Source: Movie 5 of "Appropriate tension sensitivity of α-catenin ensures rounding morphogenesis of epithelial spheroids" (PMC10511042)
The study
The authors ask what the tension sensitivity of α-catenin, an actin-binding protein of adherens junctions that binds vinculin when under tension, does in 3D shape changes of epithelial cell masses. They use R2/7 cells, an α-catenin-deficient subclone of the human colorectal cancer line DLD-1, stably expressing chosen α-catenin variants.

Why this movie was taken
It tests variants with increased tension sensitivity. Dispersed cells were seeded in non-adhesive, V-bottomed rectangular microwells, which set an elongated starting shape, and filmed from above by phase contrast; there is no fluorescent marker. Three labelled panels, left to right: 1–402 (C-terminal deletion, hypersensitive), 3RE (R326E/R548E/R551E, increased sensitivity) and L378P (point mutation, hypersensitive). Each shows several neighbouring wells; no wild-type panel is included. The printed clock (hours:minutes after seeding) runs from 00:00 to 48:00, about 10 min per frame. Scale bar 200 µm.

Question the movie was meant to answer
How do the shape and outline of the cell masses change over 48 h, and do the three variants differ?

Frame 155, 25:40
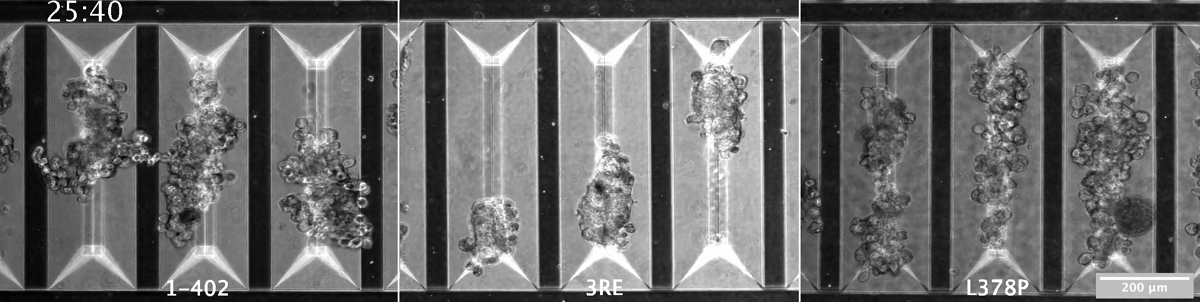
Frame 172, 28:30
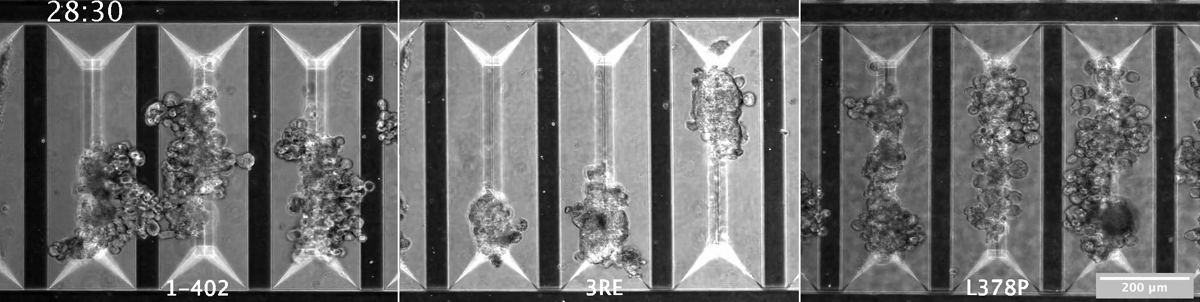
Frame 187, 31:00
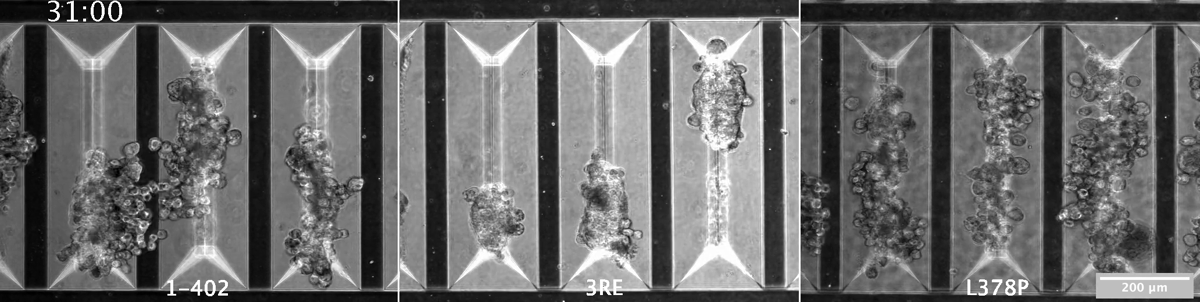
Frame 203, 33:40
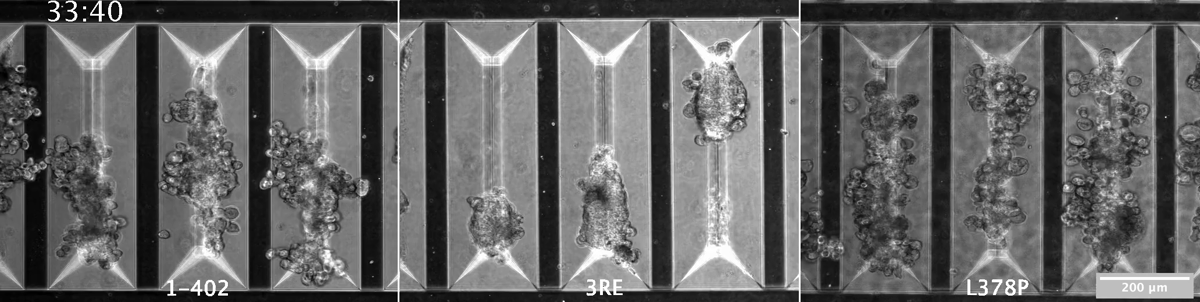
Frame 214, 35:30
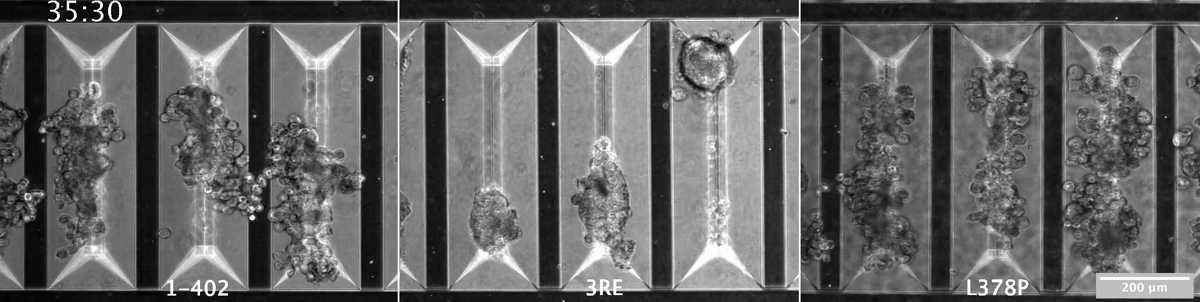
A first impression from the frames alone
L378P masses pinch into lobes with thin necks while overall length hardly changes. Seen: a long mass narrows locally into two lobes, partly refills, and another does the same later, with its ends staying near the well ends. Inference: cells gather toward several local centres, like beading of a thread, instead of pulling the whole bar in. This implies active contractility or cohesion that is fragmented or held by the ends, not simply absent. The companion-movie report that L378P shortens when myosin II is inhibited fits excess or misdirected contraction.

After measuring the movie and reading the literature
Mutant cell bars form lobes joined by necks
Two of three long bars of cells carrying the L378P α-catenin mutation narrow in places into lobes joined by thin bridges while staying long; the cause was not tested here, but it fits the authors' picture of cell groups that swing about and merge poorly better than it fits local pulling by myosin.

What cannot be settled comes first. No marker shows myosin, actin or junctions in these wells, there is no untreated L378P recording beside the blebbistatin one, and lobe fusion was not tested here. Cause is therefore inferred; only shape and timing are seen.

In this movie, bars of L378P cells do not round up. They stay close to the length of the well, become lumpy, and 2 of 3 thin to a bridge for more than an hour. A texture-based width profile gives mass 1 a neck below 0.6 of its flanking lobes from 23:50 to 27:40, another elsewhere, then a refilled outline after 32 h. The middle mass thins and ends with a 54 µm bridge, 0.32 of its neighbours, at 48:00. The third mass shows only short dips. At 42:30 the apparent pinch in the middle mass is mostly a group swung sideways out of the trough. Seeding gaps do not explain the necks: early width varies by 5-7% and does not predict later width in 3 of 3 wells. Drift and spliced frames are excluded.

Necking is not special to L378P. One of 3 wells without α-catenin necks to 0.43, deeper than two of the L378P wells, though earlier and only once.

That activity is local, not absent, is supported. That it is fragmented or end-held contraction is not. Necks of 2 h or more form in 3 of 3 L378P wells under blebbistatin, and projected area grows about 1.7-fold in 3 of 3 untreated masses. Flow at the middle mass first converges on about the neck row, as in folding; later the lobes drift apart, which fits pulling too; at mass 1 it is within error. The first reader is right that L378P bars shorten under blebbistatin, in 3 of 3 wells, and circularity hides this.

The source paper, the only one opened, offers a somewhat better account: aggregates of cohesive parts that swing, L378P masses that fold and reopen, and spheroids that do not merge. Its Fig. 3D shows a two-lobed L378P mass without comment. Against this account, mass 1 refills and the blebbistatin wells compact, so merging is slow at most, not blocked. I put it at 50%, with weak cohesion at 20%.

New is only the time course of necking. Five searches found no closer case, judged from entries. Side-by-side wells with and without blebbistatin, scored by length and neck ratio, would test what remains.

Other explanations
1. Weak cohesion plus proliferation, as in α-catenin-null cells: about 20%. For: R2/7 also stays long, spreads and is lumpy, and 1 of 3 wells necks to 0.43; the 2 of 3 against 1 of 3 difference is too small to separate the lines. Against: after 20 h R2/7 is below 0.6 in 0-3% of frames against 11-22% for L378P, though overfilled R2/7 wells could hide necks; L378P forms tight-junction networks.
2. Fragmented or end-held myosin II contraction (first reader): about 15%. For: L378P + blebbistatin shortens (upper ends from row 62 to 97, 90 and 111 in 3 of 3 wells) while untreated L378P stays long; L378P accumulates vinculin; late neck flow fits separation. Against: necks form in 3 of 3 blebbistatin wells; projected area rises; flow while the middle neck began converges on about the neck row (+9 px above, -4 px below, SEM 3.9), which fits folding and not outflow into lobes, and flow at the mass 1 neck is within error; the paper reports no obvious change with blebbistatin, although circularity is slightly higher (P<0.05). The two conditions are not side by side, and no contractility marker exists.
3. Surface-tension beading: about 10%. For: lobes along a thin bar; blebbistatin lobes coarsen into one. Against: necks wander and refill, outlines are rough, only one deep lasting neck in three wells. Spacing was not tested.
4. Seeding gaps, focus or segmentation artefact: about 5%. Against: uniform initial width, no positive early-late correlation in L378P, bare groove visible at the neck.

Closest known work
PMC10511042 (source; the only paper opened): same cells; multi-part aggregates, folding and reopening, failed fusion, a two-lobed L378P section. Left as new: the time course of spontaneous necking along the bar, in 2 of 3 masses.
Not opened, search entries only: PMC6308197, shrinkage of rod microtissues of gingival and periodontal ligament cells, necks not mentioned in the entry; PMC8097322, fusion of airway organoids into tubes; PMC5087688, αE-catenin in zebrafish convergent extension.
Searches for tissue beading and arrested coalescence returned no matching cell-aggregate result; this is weak evidence of absence.

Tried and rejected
Segmentation by local standard deviation with hole filling: rejected, groove lines and fills counted as cells; replaced by vertical-gradient texture. Automatic end-to-end length: rejected, corner lines pin both ends even for shortened 3RE masses. Neck ratio for 1-402, and for 3RE/DLD-1 once shortened: not interpretable, empty trough counts as a neck. Late blebbistatin well 2 values at row ~201: discarded, contaminated by the printed label. Optical flow: too noisy for the mass 1 neck. An earlier statement that R2/7 necks are shallower was dropped: its deepest is 0.43, against 0.47 and 0.52 in two L378P wells. An earlier statement that two blebbistatin wells only dip briefly was corrected to runs of 2 h or more.

